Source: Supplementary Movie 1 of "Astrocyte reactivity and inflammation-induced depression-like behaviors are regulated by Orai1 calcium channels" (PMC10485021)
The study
The authors delete Orai1 in mouse astrocytes and ask what this does to astrocyte calcium, gene expression, metabolism, brain inflammation and behaviour, including after an injection of lipopolysaccharide (LPS), which causes inflammation in the body.

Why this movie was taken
From the order in which the text cites the movies, it is the wild-type (Orai1 fl/fl), saline-injected control, to be compared with Orai1-knockout and LPS-injected mice; the file itself carries no genotype or treatment label. A virus with an astrocyte-specific promoter makes hippocampal astrocytes express the calcium sensor GCaMP6f (grey, brighter when calcium rises). An acute brain slice, cut about a day after the injection, is filmed by two-photon microscopy in the stratum radiatum of CA1, at room temperature. One panel, 1 frame per second, clock 0 to 179 s. The scale bar is unlabelled; it is 20 µm in the matching figure, but this is not confirmed for the movie.

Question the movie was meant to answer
In a control slice, does astrocyte calcium change over three minutes, and if so where in the cells and how often?

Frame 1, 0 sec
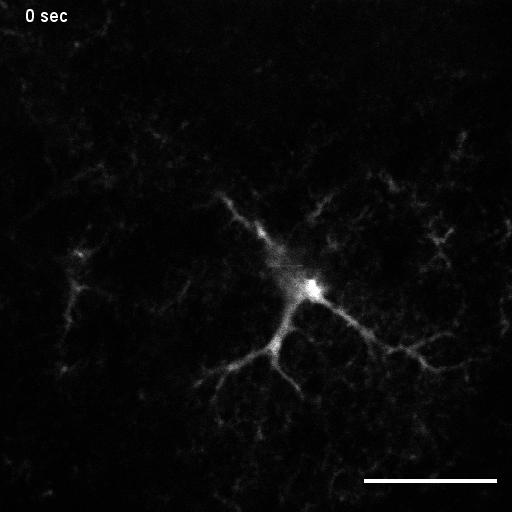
The astrocyte at the centre is a branching support cell of stratum radiatum, where CA3 axons synapse on CA1 dendrites. Its soma gives off several thick processes that divide into thinner branches, and beyond them lies a faint mesh of the kind formed by fine astrocyte branchlets, which in other work contact synapses. Astrocytes signal largely through calcium: receptors for neurotransmitters trigger IP3-driven release from the endoplasmic reticulum, and when that store empties, STIM proteins open Orai1 channels in the plasma membrane, letting calcium in to prolong signals, refill the store and influence gene expression. This slice, probably from a saline-treated mouse with Orai1 intact, should show how much calcium activity occurs without added stimulation.

At this moment GCaMP6f is brightest in a compact patch on one side of the soma, where a main process begins, while the rest of the soma is dimmer and the large branches intermediate. The patch may be a local calcium rise, but thick cytoplasm or concentrated sensor beside a nucleus that largely excludes it would look similar; only change over time can decide. A neighbouring astrocyte and scattered branch fragments are faint, consistent with low calcium, weak expression or lying partly out of focus.

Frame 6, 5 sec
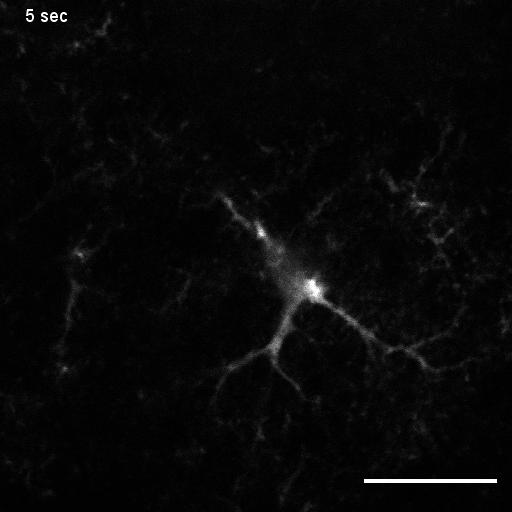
Calcium in this astrocyte may be changing separately in different branches rather than through the whole cell. Fine branchlets beyond the soma, on the side of the main process leaving the bright patch, become more visible from about 2 s, and by 5 s one junction among them stands out. Meanwhile the soma, its thick processes and a short nearby branch dim slightly. A local rise like this could come from store release or calcium entry across the membrane of thin branchlets, where a small influx changes concentration strongly; GCaMP6f cannot tell these sources apart.

A slight focus shift is a serious alternative, because other thin segments appear or fade in the same seconds, including a fragment in the far corner of the field. The somatic patch persists with only modest dimming, which fits thick cytoplasm or a slowly decaying calcium signal. No wave crosses the cell, and the neighbouring astrocyte shows no clear response.

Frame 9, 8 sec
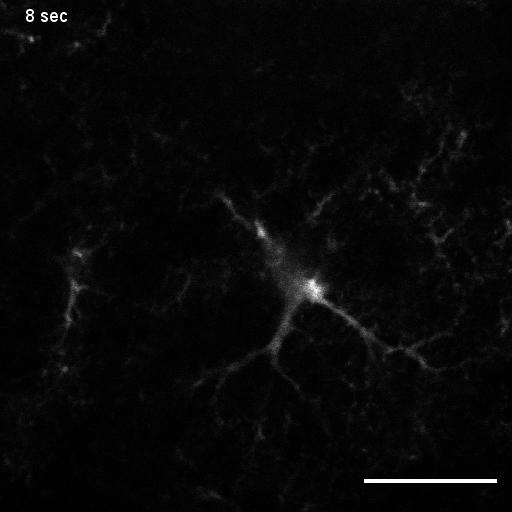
Calcium is probably rising in several separate astrocyte compartments while it begins to fall in the central soma. The neighbouring astrocyte's long process about doubles in brightness from 6 to 8 s, most clearly along its middle stretch, so that cell is no longer silent. Among the fine branchlets beyond the central soma, the junction that stood out at 5 s starts to dim, while a more distal tip becomes visible from 6 s and is clearer by 8 s. The short branch near the soma also recovers from its earlier dimming. This staggered timing suggests small local signals, each probably fed by nearby store release or membrane entry, rather than one wave.

The somatic patch and the paler soma lose roughly a tenth to a fifth of their signal in three seconds, with outlines unchanged. That could be the start of calcium clearance after a rise that began before the recording, or slight drift in depth; a further fall with the attached processes still sharp would favour calcium.

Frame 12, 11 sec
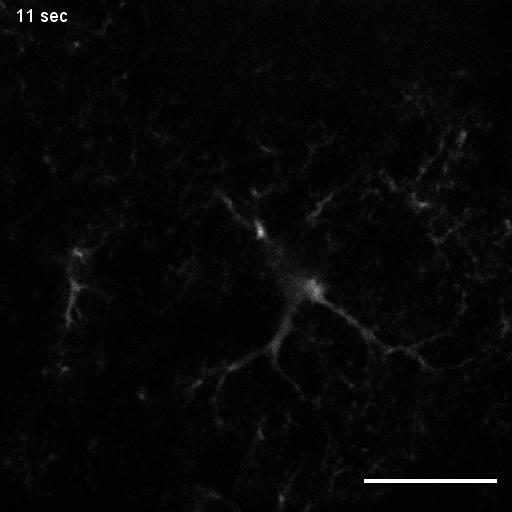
Calcium is probably falling in the central astrocyte's soma while its processes hold their level. From 8 to 11 s the somatic patch loses about half its signal, along with the paler soma around it, while the bright spot at the base of the opposite process barely changes and a side branch of the lower process becomes slightly clearer. Bleaching or a general loss of signal would not spare these parts. A somatic calcium signal could decay over seconds in this way as pumps return calcium to the endoplasmic reticulum or export it.

Movement of the soma out of the focal plane is the alternative, but the processes attached to it keep the same sharp outlines as it dims, which a shift in depth large enough to lose a whole soma should not allow. Fine twigs beyond the opposite process and fragments far below the cell do come into view as the corner fragment fades, so some slow drift, or separate branchlet signals, may be added. The neighbouring astrocyte's process stays bright without a further clear rise, and no wave links the two cells.

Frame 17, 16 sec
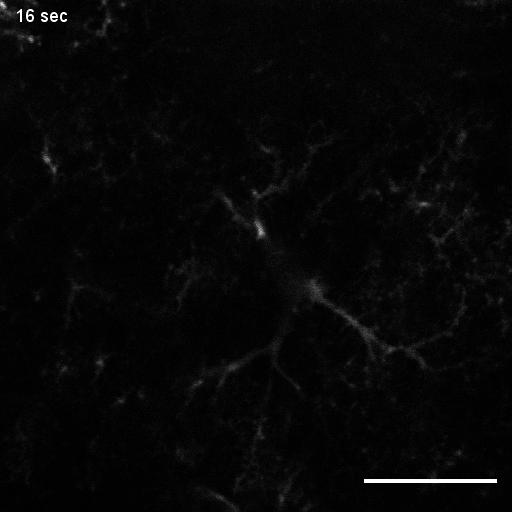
Calcium in the central astrocyte's soma very likely finishes falling to a low level, while it stays higher in the processes. The soma and the root of its lower process nearly vanish by 16 s, yet the process leaving the patch holds its brightness and shape, and the lower process's outer branches and the base of the opposite process persist. A soma joined to processes that remain sharp cannot easily have left the imaged plane, so pumps lowering somatic calcium, which leaves the sensor dark, explain the loss better. The neighbour's process fades over the same seconds with its outline kept, as if its own signal were also being cleared.

Local signals continue elsewhere. A spot among the distal branchlets brightens around 12 to 14 s and dims by 16 s, and processes in the far corner brighten sharply by 14 to 15 s. The short branch near the soma fades as a continuous twig emerges beyond the opposite process and a thin descending branch appears. Slow drift may contribute to these fine changes, since there is no calcium-independent marker to exclude it.

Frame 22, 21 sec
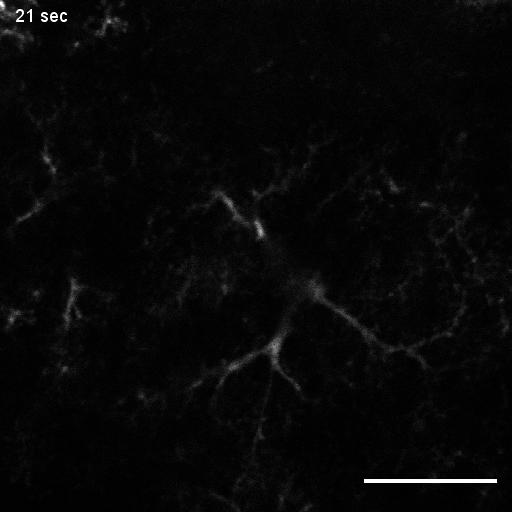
Calcium rises in the central astrocyte's lower process and moves inward toward the soma, which is still dim. The process weakens until 18 s; then its outer part brightens at 19 to 20 s, and the branch point follows about a second later, so that by 21 s the branch point is several times brighter and the root toward the soma is just starting to fill. The same forked outline is kept throughout, and the other lower main process shows no matching rise. This fits store release that regenerates from one stretch of endoplasmic reticulum to the next, though membrane entry could add to it.

Other processes brighten in the same two or three seconds: the neighbouring astrocyte's long process recovers from 20 s along its earlier outline, and a separate short branched process near the field edge lights up from 20 s along a line that was already faintly visible. Near-simultaneous activity in separate processes could reflect a shared trigger, but with no wave seen between them it may be chance, and a brief small shift in focus could add to the fine fragments.

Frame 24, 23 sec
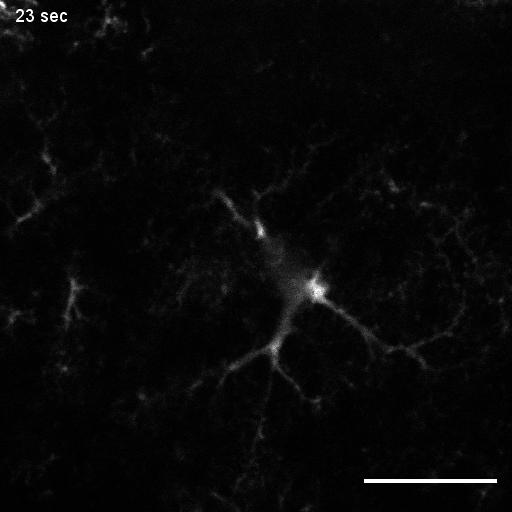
The calcium rise in the lower process very likely invades the central astrocyte's soma. The somatic patch strengthens at 22 s and by 23 s is at least four times brighter than at 21 s, and the paler soma and the root of the lower process fill in with it, about two seconds after the process's branch point. The spur beside the patch and a hooked tip on one side branch of the lower process light up too, while the process leaving the patch brightens little, as if it lagged. The attached processes keep their outlines through this jump, so soma and root did not simply come back into focus.

The order, from process to soma, matches what is known from other work: in the hippocampus of awake mice, astrocyte calcium spreads from distal processes to the soma over seconds (PMC11089000), and in cortex the soma responds once enough of the arbor is active, which needs IP3 receptor type 2 (PMC11649242). Store release is therefore a likely source here, though the sensor cannot show it. Between branch point and soma the front is not resolved at one frame per second, since root and soma rise together.

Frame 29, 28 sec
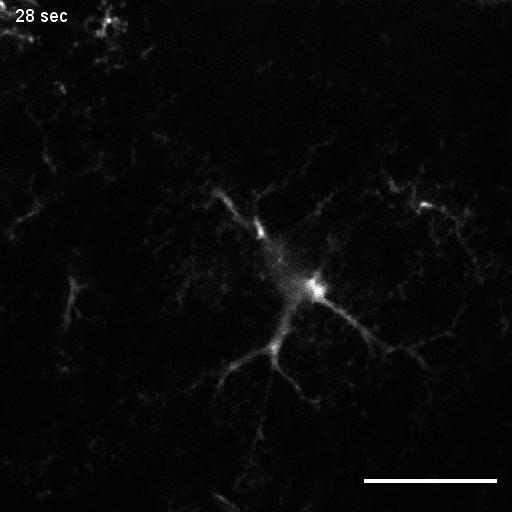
Calcium stays high in the central astrocyte's soma and spreads outward into other parts of the cell. The patch and paler soma reach a plateau at 24 s that holds through 28 s, and the process leaving the patch, which lagged at 23 s, brightens by about half by 25 s. A plateau of several seconds is expected when store release is renewed or membrane entry sustains it while pumps work against it, so the absence of an immediate decline does not argue against a somatic signal. Store-operated entry could contribute, but the sensor cannot say whether Orai1 does.

A short segment among the distal branchlets shows a further local rise: already faintly visible at 23 s, it brightens clearly at 25 s and is still strong at 28 s. In such a thin compartment, modest release or entry could raise calcium sharply. The short branched process near the field edge, lit since 20 s, is fading, and the neighbour's long process dims slightly. Processes in the far corner also brighten by 28 s, without any visible wave linking them to this cell.

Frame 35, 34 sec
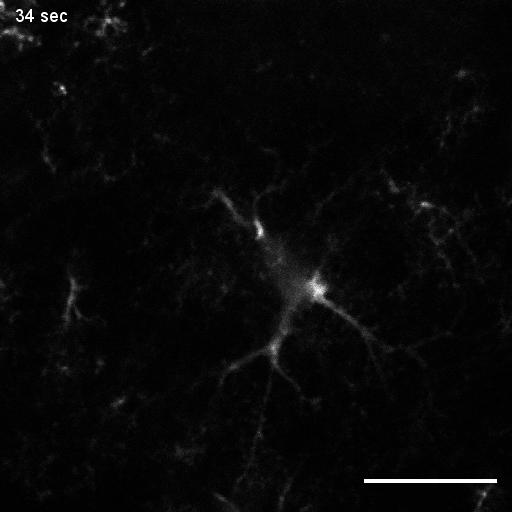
The central astrocyte's soma is still holding raised calcium, about ten seconds after the signal reached it, and is only beginning to recover. The patch and paler soma dim by roughly a seventh over these six seconds, and the bright spot at the base of the opposite process barely changes. Slow decline from a plateau suggests that continued release or membrane entry nearly balances pumping.

The distal branchlet segment stays bright until about 32 s, then weakens but remains visible at 34 s, a rise and fall over roughly ten seconds that suits a local signal being cleared. The short branched process near the field edge loses its signal within about a second around 31 s, ending some ten seconds of activity. Nearby twigs and a thin descending branch from the process leaving the patch also change, so slow drift in depth probably adds to the finer differences.

A small spot near the far-corner processes, which flashed briefly at 28 s, brightens abruptly again at 34 s and more strongly. This could be a recurrent microdomain signal, although its decay is not yet seen.

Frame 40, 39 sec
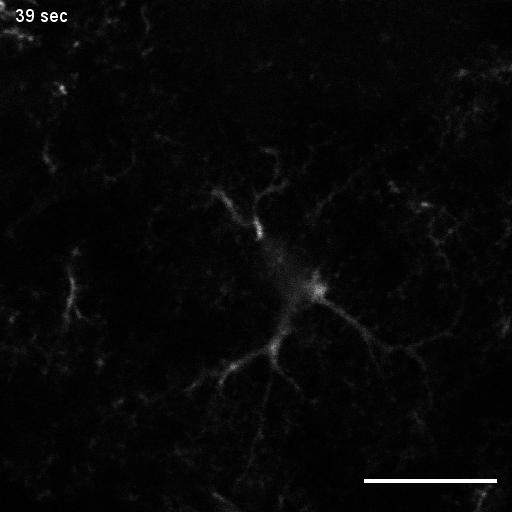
Calcium is very likely falling in the central astrocyte's soma as pumps overtake release and entry. The somatic patch and the paler soma dim by more than a third, fastest over the last two or three seconds, with the patch's outline unchanged. Outer branches do not follow: a side branch of the lower process appears longer from 36 s, and the curled twig beyond the opposite process and the outer fork of the process leaving the patch become clearer from about 37 s. Growth is far too slow to produce such lengths in seconds, so calcium filling existing branches, or slow drift bringing them into the plane, must explain them. A similar loss of somatic signal with processes preserved occurred by 16 s; as then, the soma could hardly leave focus alone. Soma and processes therefore seem to handle calcium separately.

The spot near the far-corner processes stays bright through 39 s while the branched process beside it fades. That could be a sustained microdomain signal, but it shows little decay yet. The distal branchlet segment is dimmer but persists, in keeping with clearance there.

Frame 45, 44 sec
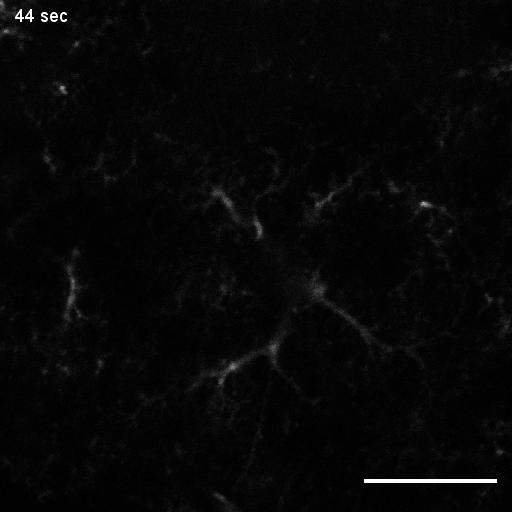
The central astrocyte's somatic calcium returns to the low level it had before the rise at 22 s. The somatic patch, the paler soma and the root of the lower process fade through 42 to 44 s, so the somatic signal lasted roughly 15 s at half height, with a rise of one or two seconds and a fall of about ten. A fast rise and slow fall are what release followed by pumping would give. The bright spot at the base of the opposite process dims less, the process leaving the patch keeps its shape, and the twig beyond the soma strengthens from 42 s as a fine tuft appears along the lower process; local signals or slow drift could each contribute to those fine changes.

A short segment among the distal branchlets, probably the one followed since 25 s, is dim at 41 to 42 s, then brightens abruptly at 43 s and stays bright at 44 s. A repeated rise would suit recurrent store release or membrane entry in a thin compartment, but adjoining twigs sharpen at 43 s too, so drift may contribute. The far-corner spot dims slowly, which does not suit a brief transient.

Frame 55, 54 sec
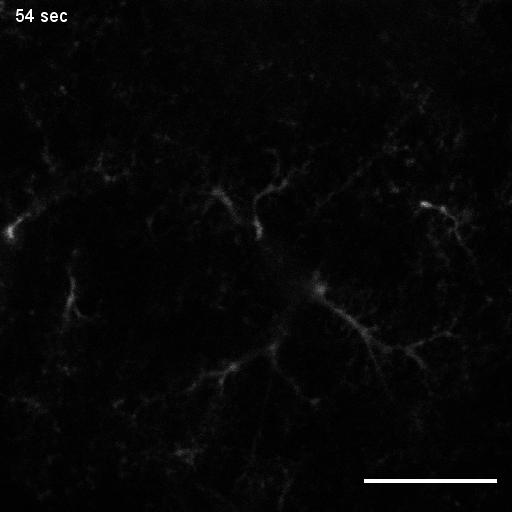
Calcium rises again in the central astrocyte's lower process, but this time it does not reach the soma. Its branch point nearly doubles in brightness from 44 to 46 s, holds until about 50 s and falls back by 54 s with the forked outline kept, while the soma stays at its low level. A similar start at 20 s ended in a somatic rise, so invasion of the soma is conditional; too little of the arbor may have been active this time, a guess that fits the spatial threshold found in cortical astrocytes (PMC11649242).

The distal branchlet segment may also repeat: it dims between 46 and 49 s, brightens sharply by 51 s and is still strong at 54 s. An adjoining stretch now appears as a continuous branch, so calcium is spreading along it or more of it has entered the plane.

The process at the field edge, active from 20 to 30 s, brightens along its shaft from 49 s, and its end becomes the brightest structure by 54 s. It was faintly visible beforehand and the forked process beside it changes little, so a calcium rise is likelier than arrival in focus. The far-corner spot fades slowly.

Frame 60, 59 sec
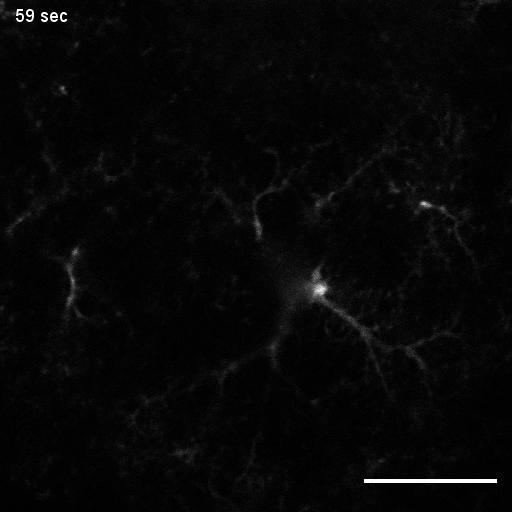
Calcium very likely surges in the central astrocyte's soma for a second time. The patch stays dim until 57 s, more than doubles within one second at 58 s and is about four times its low level by 59 s; the root and branch point of the lower process rise in the same second, while the paler soma on the far side of the patch only begins to fill. The attached processes keep their outlines and the wider field changes no more than usual, so a shift in focus does not account for it. No rise is seen in the outer lower process just beforehand, unlike at 20 s, so this surge probably started at or near the soma, or in branches outside the plane. Store release could lift somatic calcium this fast. The process leaving the patch brightens only slightly so far.

The edge process loses its bright end between 56 and 58 s, about four seconds after it lit up. Its line remains faintly visible and the forked process beside it does not fade, which suits calcium being cleared. The far-corner spot flashes again at 56 to 57 s. The distal branchlet segment dims around 57 to 58 s and partly recovers at 59 s, too small a change to count as another event.

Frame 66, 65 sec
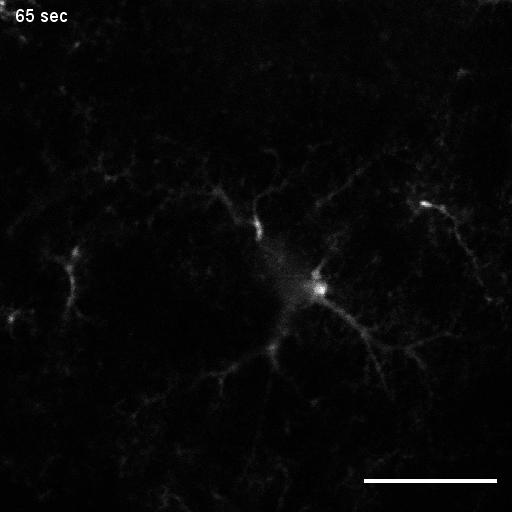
The somatic calcium surge spreads outward through the central astrocyte. From the patch, the paler soma fills progressively across to the opposite process, whose base brightens by 62 to 63 s, some three seconds after the patch. In the other direction the spur beside the patch lights up along its length and reaches its faint tuft by 62 s, about four seconds after the soma. The spur occupies the same place it did during the rise at 23 s, so calcium is filling an existing process rather than a new one growing or entering focus. Spread from the soma into the arbor after a somatic rise is also reported in cortical astrocytes (PMC11649242), and regenerative store release would suit its pace. The patch stays bright through 65 s, so release or entry still keeps up with pumping.

The distal branchlet segment stays bright while more of its thin continuation appears, showing no clear new rise. A small spot at the field edge appears at 60 s and persists; one lit up briefly in the same place at about 20 s, so it may be a recurrent local signal.

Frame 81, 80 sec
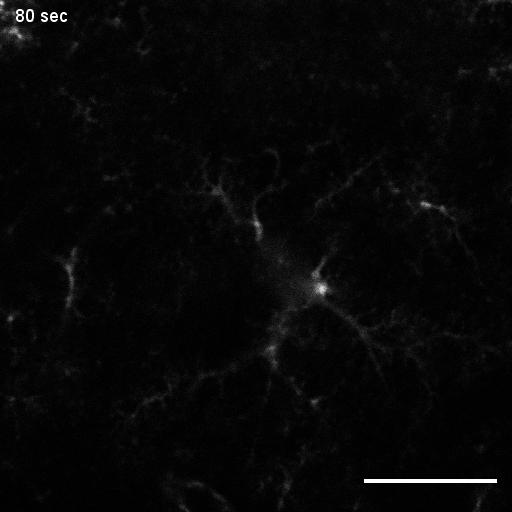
The central astrocyte's soma holds raised calcium for more than 20 s after the surge at 58 s and only slowly declines. The patch and paler soma are brightest at about 66 to 70 s and have lost roughly a fifth by 80 s. So long a plateau needs continued release or entry to offset the pumps; store-operated entry is one candidate, but nothing here reports its source.

The edge process flickers at 69 to 71 s, a small rise over in two or three seconds while the soma is steady, so a brief local calcium signal is likely.

The branches are also changing depth slowly. The outer fork of the process leaving the patch breaks up by 68 s and is nearly lost by 70 s, while a fine mesh of branchlets fills in along the shaft by 75 to 80 s. A beaded branch of the lower process extends into view, and curved processes far below the cell emerge, too much new structure for growth in seconds. The distal branchlet segment stays bright until about 75 s, then dims by 80 s together with its thin continuation, from clearance or loss of focus. The far-corner processes brighten by 68 to 72 s, with no wave linking them to this cell.

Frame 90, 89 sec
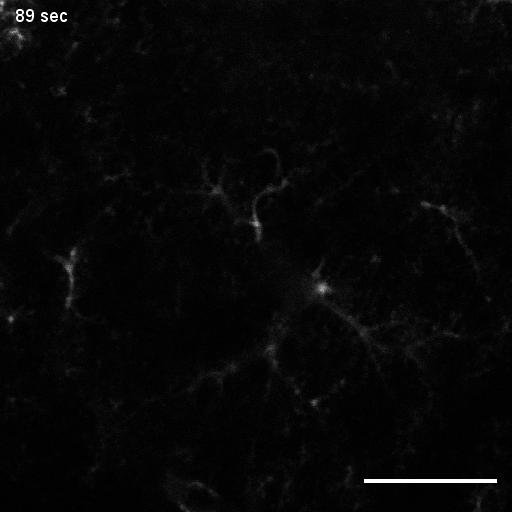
Calcium is very likely being cleared from the central astrocyte's soma, ending the rise that began at 58 s. The somatic patch, the paler soma and the spur dim together, mostly by 86 s, and the root of the lower process weakens, while the opposite process roughly keeps its brightness and gains a continuous outer branch from 82 s. The spur empties from its tip toward its base without changing place. The somatic signal has lasted roughly 25 s at half height, longer than the one from 22 s, and again rose in a second or two but fell over about ten.

The best local candidate is the far tip of the lower process, which brightens at 82 s, holds to about 84 s and fades by 88 s. A few seconds would suit store release or membrane entry followed by clearance in a thin branchlet, although the outer part of the process also fades by 89 s, so drift may contribute. The distal branchlet segment's thin continuation fills in from 84 s without a matching rise in the segment. A faint spot beyond the soma, visible from 86 s, is of uncertain cause.

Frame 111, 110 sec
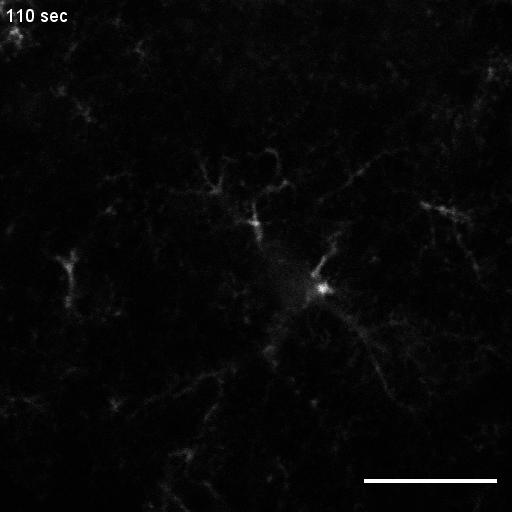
The process at the field edge very likely undergoes a large calcium rise, stronger than the one at 54 s in the same place. Faint but already visible from 89 to 96 s, its end becomes the brightest structure in the field by 100 s, is clearly dimmer by 103 s and is barely visible by 106 s, about five seconds at half height. Store release or membrane entry followed by pumping would suit this course, and drift explains it less well, since the process was there beforehand and the stem of the forked branch changes much less. The near arm of the forked branch fills in toward it from 98 to 100 s, within about a second of the edge process, while the other arm does not; calcium or IP3 may be shared between them, or one trigger may reach both.

Calcium is probably rising in the central soma too, more slowly than at 22 and 58 s. The patch roughly doubles from 101 to 110 s as the paler soma fills in, and the spur lights up again from 102 s and reaches its tuft by about 108 s. The spur brightens at least as early as the patch, so this rise may enter from that process. Slow drift may add to it, as the lower process's outer branches change shape.

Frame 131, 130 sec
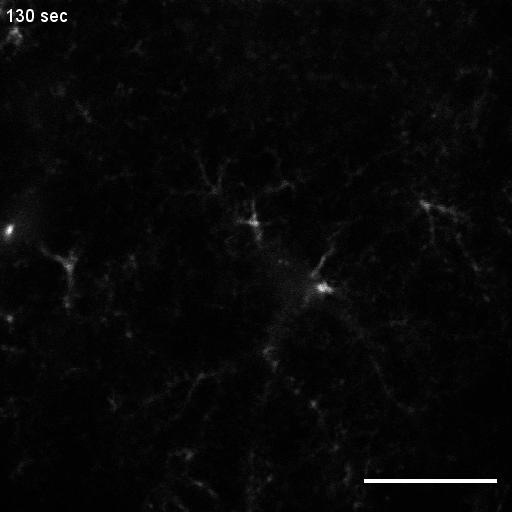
The edge process very likely undergoes another calcium rise, followed within about a second by the near arm of the forked branch beside it. The edge process is weak through 127 s, with only a one-second gain at 120 s, then becomes the brightest structure by 130 s. A diffuse glow surrounds it, as expected if parts of the cell above or below the plane also brightened. The forked branch fades from 110 to 127 s, then recovers by 130 s with one arm reaching toward the edge process. Joint brightening at 100 and 130 s suggests shared cytoplasm or coupled cells, with store release or membrane entry raising calcium in both. No decay is visible yet.

The central soma holds its moderate calcium level from 112 s until about 126 s and then begins to fall. Elsewhere in this cell, the distal branchlet segment brightens within a second at 111 s, fades by 118 s and returns by 122 s, and a bead beyond the lower process brightens several-fold from 118 to 122 s, then loses about a third or more by 130 s while neighbouring beads stay faint. Such abrupt, separate changes suit local calcium signals, although slow drift may contribute.

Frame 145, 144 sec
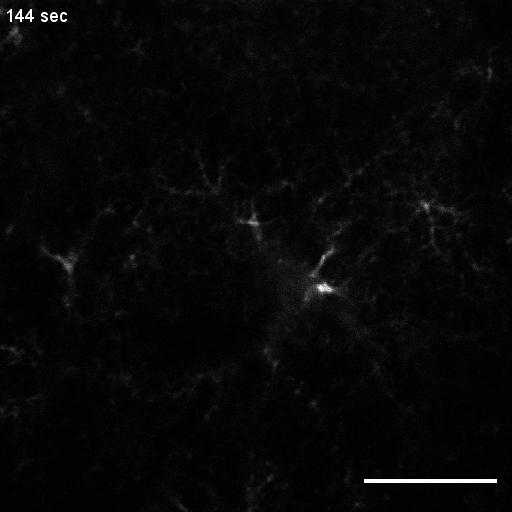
Calcium in the edge process very likely falls back to rest within a few seconds, supplying the decay that was missing at 130 s. The process is still the brightest structure at 132 s but only a faint remnant by 135 s, and stays weak through 144 s, about four seconds at half height. Its outline remains visible and the near arm of the forked branch stays bright to about 144 s, so pumps clearing released or entering calcium explain the drop better than loss of focus. With the similar event at 100 s, this supports brief, recurrent activity. The two rose together but fell apart, so if they share a signal, each clears or renews it separately.

The central soma dips to a trough at about 134 s, then probably has a modest calcium rise. The spur beside the patch brightens from 137 s, and the patch follows by 139 s; both remain bright at 144 s, the patch at about one and a half times its trough. The order suggests entry from that process into the soma. A twig beyond the soma emerges from 135 s as beads beyond the lower process fade, so slow drift may add to the change.

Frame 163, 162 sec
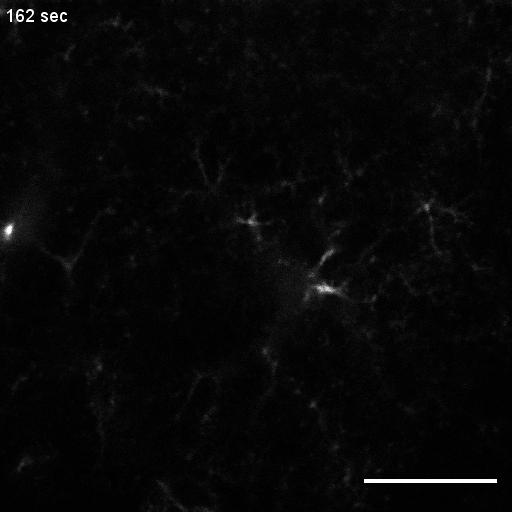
Calcium very likely rises again in the edge process. It is faint through 153 s, flickers up at 156 s, falls back by 159 s and becomes by far the brightest structure by 162 s. The diffuse glow around it recurs from 130 s, as if unresolved branchlets or parts of its cell outside the plane also rose. A small gain came before the large rise at 130 s too, so a minor release may sometimes prime a larger one, since modest calcium sensitises IP3 receptors; but the flicker at 69 to 71 s led to no large rise for almost 30 s, so this is only a hint. Large rises at 54, 100, 130 and 162 s are 30 to 45 s apart, perhaps the time the store needs to refill, where Orai1 could contribute but is not tested here. The near arm of the forked branch dims in the last seconds before this rise and has not yet responded.

The central soma keeps the calcium level it reached by about 140 s, declining only slowly and with no new rise. Its patch lengthens into a forked shape while beads beyond the lower process reappear, gradual changes that fit slow drift in depth. Decay of the new event is not yet visible.

